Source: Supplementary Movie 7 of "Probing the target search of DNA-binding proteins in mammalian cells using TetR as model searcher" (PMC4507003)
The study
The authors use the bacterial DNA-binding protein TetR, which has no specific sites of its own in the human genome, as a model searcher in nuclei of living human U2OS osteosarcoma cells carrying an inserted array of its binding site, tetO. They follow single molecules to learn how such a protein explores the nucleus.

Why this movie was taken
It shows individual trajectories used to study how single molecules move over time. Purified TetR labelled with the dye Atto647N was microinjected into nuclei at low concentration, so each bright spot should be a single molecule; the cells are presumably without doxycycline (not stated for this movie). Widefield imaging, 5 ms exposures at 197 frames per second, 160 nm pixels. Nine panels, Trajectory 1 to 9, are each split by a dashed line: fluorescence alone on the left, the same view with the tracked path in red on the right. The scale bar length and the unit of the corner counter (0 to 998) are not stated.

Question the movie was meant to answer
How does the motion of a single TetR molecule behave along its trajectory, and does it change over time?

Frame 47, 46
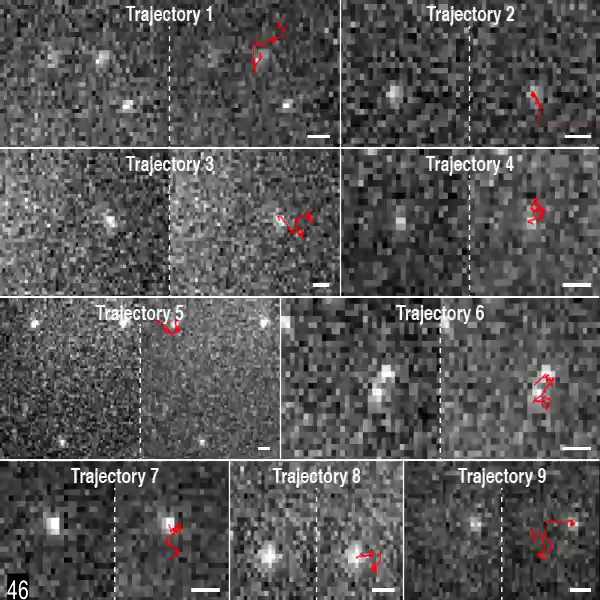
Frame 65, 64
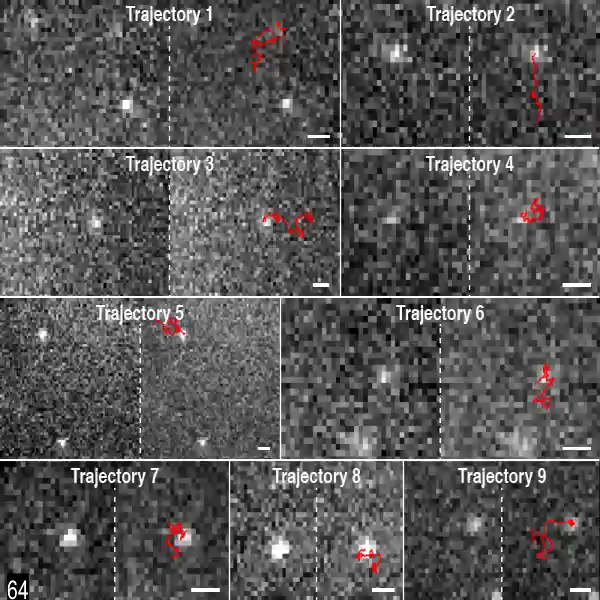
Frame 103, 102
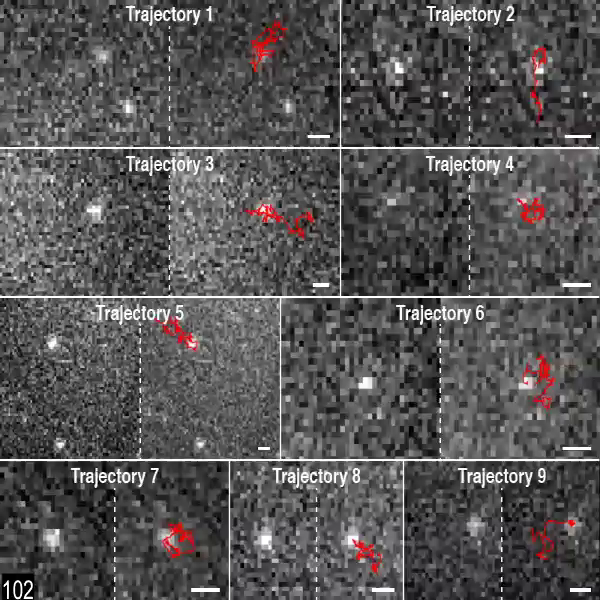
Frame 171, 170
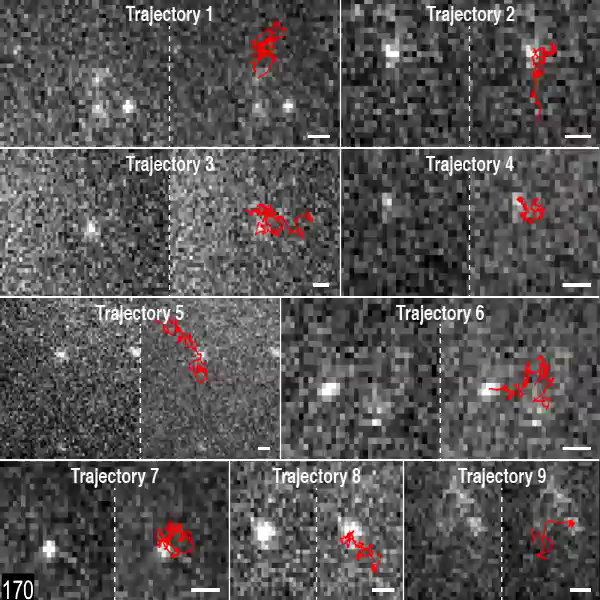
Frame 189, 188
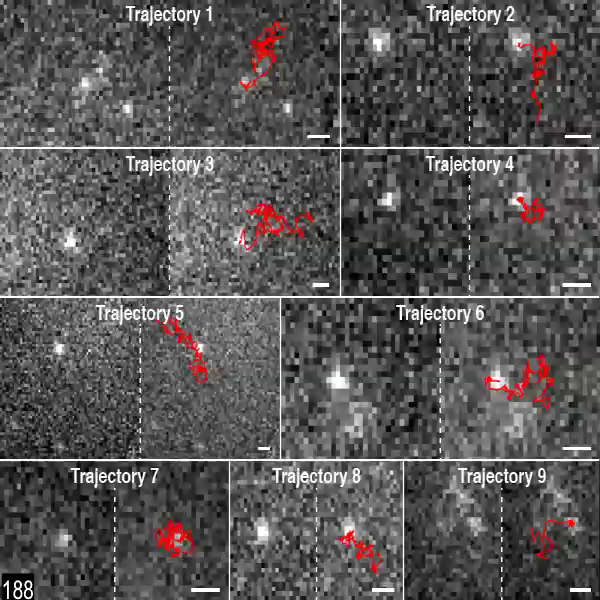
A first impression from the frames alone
TetR hold times look too spread out for one kind of weak contact. Seen: some tight holds end after about 36 counts (Trajectory 2, 10-46), 76 counts (7, about 254-330) and 126 counts (4, about 86-212). Others show no release: 3 from about 620 (at least 378 counts) and 6 from about 320 (about 678 counts, with small shifts). Position jitter is similar in short and long holds, about 0.05 µm. Inference: if the released holds were typical of one exponential process with a mean near 80 counts, a hold of more than 600 counts would be very unlikely. TetR without genomic sites would then have at least two retention classes, for example brief nonspecific contacts and something much longer: an operator-like sequence, a closed chromatin pocket, or the tetO array. This is only nine selected tracks, and long holds are easier to track.

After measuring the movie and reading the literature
TetR contact times vary widely; already published
Single TetR molecules stop in the nucleus for anything from about a tenth of a second to several seconds, and the source paper already measured this broad spread and showed that it does not fit one simple kind of weak contact.

The long hold that matters here is one event: Trajectory 3, 1 of 27 still periods in nine selected tracks. What makes it stay was not testable in this movie, nor was a survival curve over all raw tracks. The conclusion that TetR contacts are too varied for one exponential rests on the source paper.

I tracked the spot in each panel and marked stretches of tight position. The method recovered 6 of 6 binding events marked by the authors in the track that matches Trajectory 1. All three released holds named by the reader are right to within a few counts. Trajectory 3 stops at count 622 and stays within 0.05 µm for at least 374 counts, 1.87 s. With stricter thresholds it splits into pieces, as an immobile spot with the same noise would.

Two parts fail. Trajectory 6 is not one 678-count hold: it breaks into seven runs, more than noise gives, and drifts with twice the spread of Trajectory 3. Trajectory 9 simply freezes at count 122.

The reader's statistics use only holds that ended. With the unfinished ones, the reader's five values fit one exponential (P=0.69). My own runs are mixed: the longest-hold test gives P=0.04-0.21, while a heavy-tailed fit is preferred at each threshold (p<=0.007). The latter is inflated by chance slow stretches of moving molecules, so nine tracks do not settle it.

The paper does. It reports contacts of about 158 ms and longer ones often exceeding several seconds. Fig. 3a plots what I match to the Trajectory 3 hold as event B7, 3.15-6.2 s. Survival from 353 continuous and 848 time-lapse events falls as a power law of exponent about -0.7 to about 100 s. So 'not one exponential' is right, and 'at least two classes' is better read as a continuum. The authors propose varied DNA sequences, argue against rapid rebinding as sole cause, and say the sequence explanation is not fully demonstrated. The slow population is nearly lost with doxycycline or operator oligos, though one short event is marked with doxycycline. LacI has a similar tail.

Movie 4 supports long holds: 8 of 8 slow panels stay put until they freeze at 120-596 counts. Movies 3 and 10 were not testable. The array is an unlikely site but no channel excludes it.

Nothing in the main claim is new. The nearest other paper opened, on the glucocorticoid receptor, uses two bound fractions. What remains is the slow wandering of Trajectory 6, tighter than the confinement in Supplementary Fig. 2, cause unknown.

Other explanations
1) One exponential. The reader set the mean from released holds only; including the unfinished ones the reader's five values give mean 431 counts and P(any >= 678)=0.69. My runs give mixed answers (above). The paper's full data exclude it. About 5%.
2) Exactly two retention classes. For: short and long cases. Against: intermediate runs (T2, 164 and 70 counts, contiguous) and no plateau in the population curve. About 10%; no two-exponential fit was run.
3) The long hold is at the tetO array. For: the cells may carry the array, and this movie has no array channel. Against: quasi-immobile spots are scattered through the nucleus, the matching event is classed nonspecific, array binding is very rare. About 5%.
4) Local rebinding or confinement. T6 and late T2 wander slowly, so likely there (about 60% for T6). For T3 about 15%: no drift is seen, and the authors argue that hopping alone gives an exponential tail.
5) Artefact. Explains T9 (frozen panel). T3 and T6 change in every kept frame. Joining of two molecules in T3 cannot be excluded but no jump or gap was seen; about 2%.

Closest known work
PMC4507003 (opened; the source): same molecules, same conclusion, with a power-law continuum in place of two classes, including the survival curve and the Dox and competitor tests. I saw no DNA-binding mutant or tetO-free cells used for dwell times.
PMC3954550 (opened): glucocorticoid receptor FRAP needing two bound fractions with 2-4 fold different times; same idea, but a native receptor and a two-class model.
PMC5482060 and PMC5567047 (not opened; openings only): dwell times of steroid receptors and p53.
Left as new: nothing in the main claim; only the slow wandering of T6 (1 of 9 tracks) is not singled out in what I read.

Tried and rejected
The event list in a check was typed by hand, with one value doubled and one left out; a check replaces it using automatic runs (27 and 20 events), and adds a heavy-tail comparison that went against my first statement that these tracks say nothing. Movie 3 stationary-spot counts: detector ranked conditions implausibly and gave runs lasting the whole movie in all four, so not used. The first panel-change script ran out of memory, redone. Literature searches for power-law dwell times gave mainly the source. Trajectories 2, 5, 6, 8 and 9 were not matched to a plotted trace.

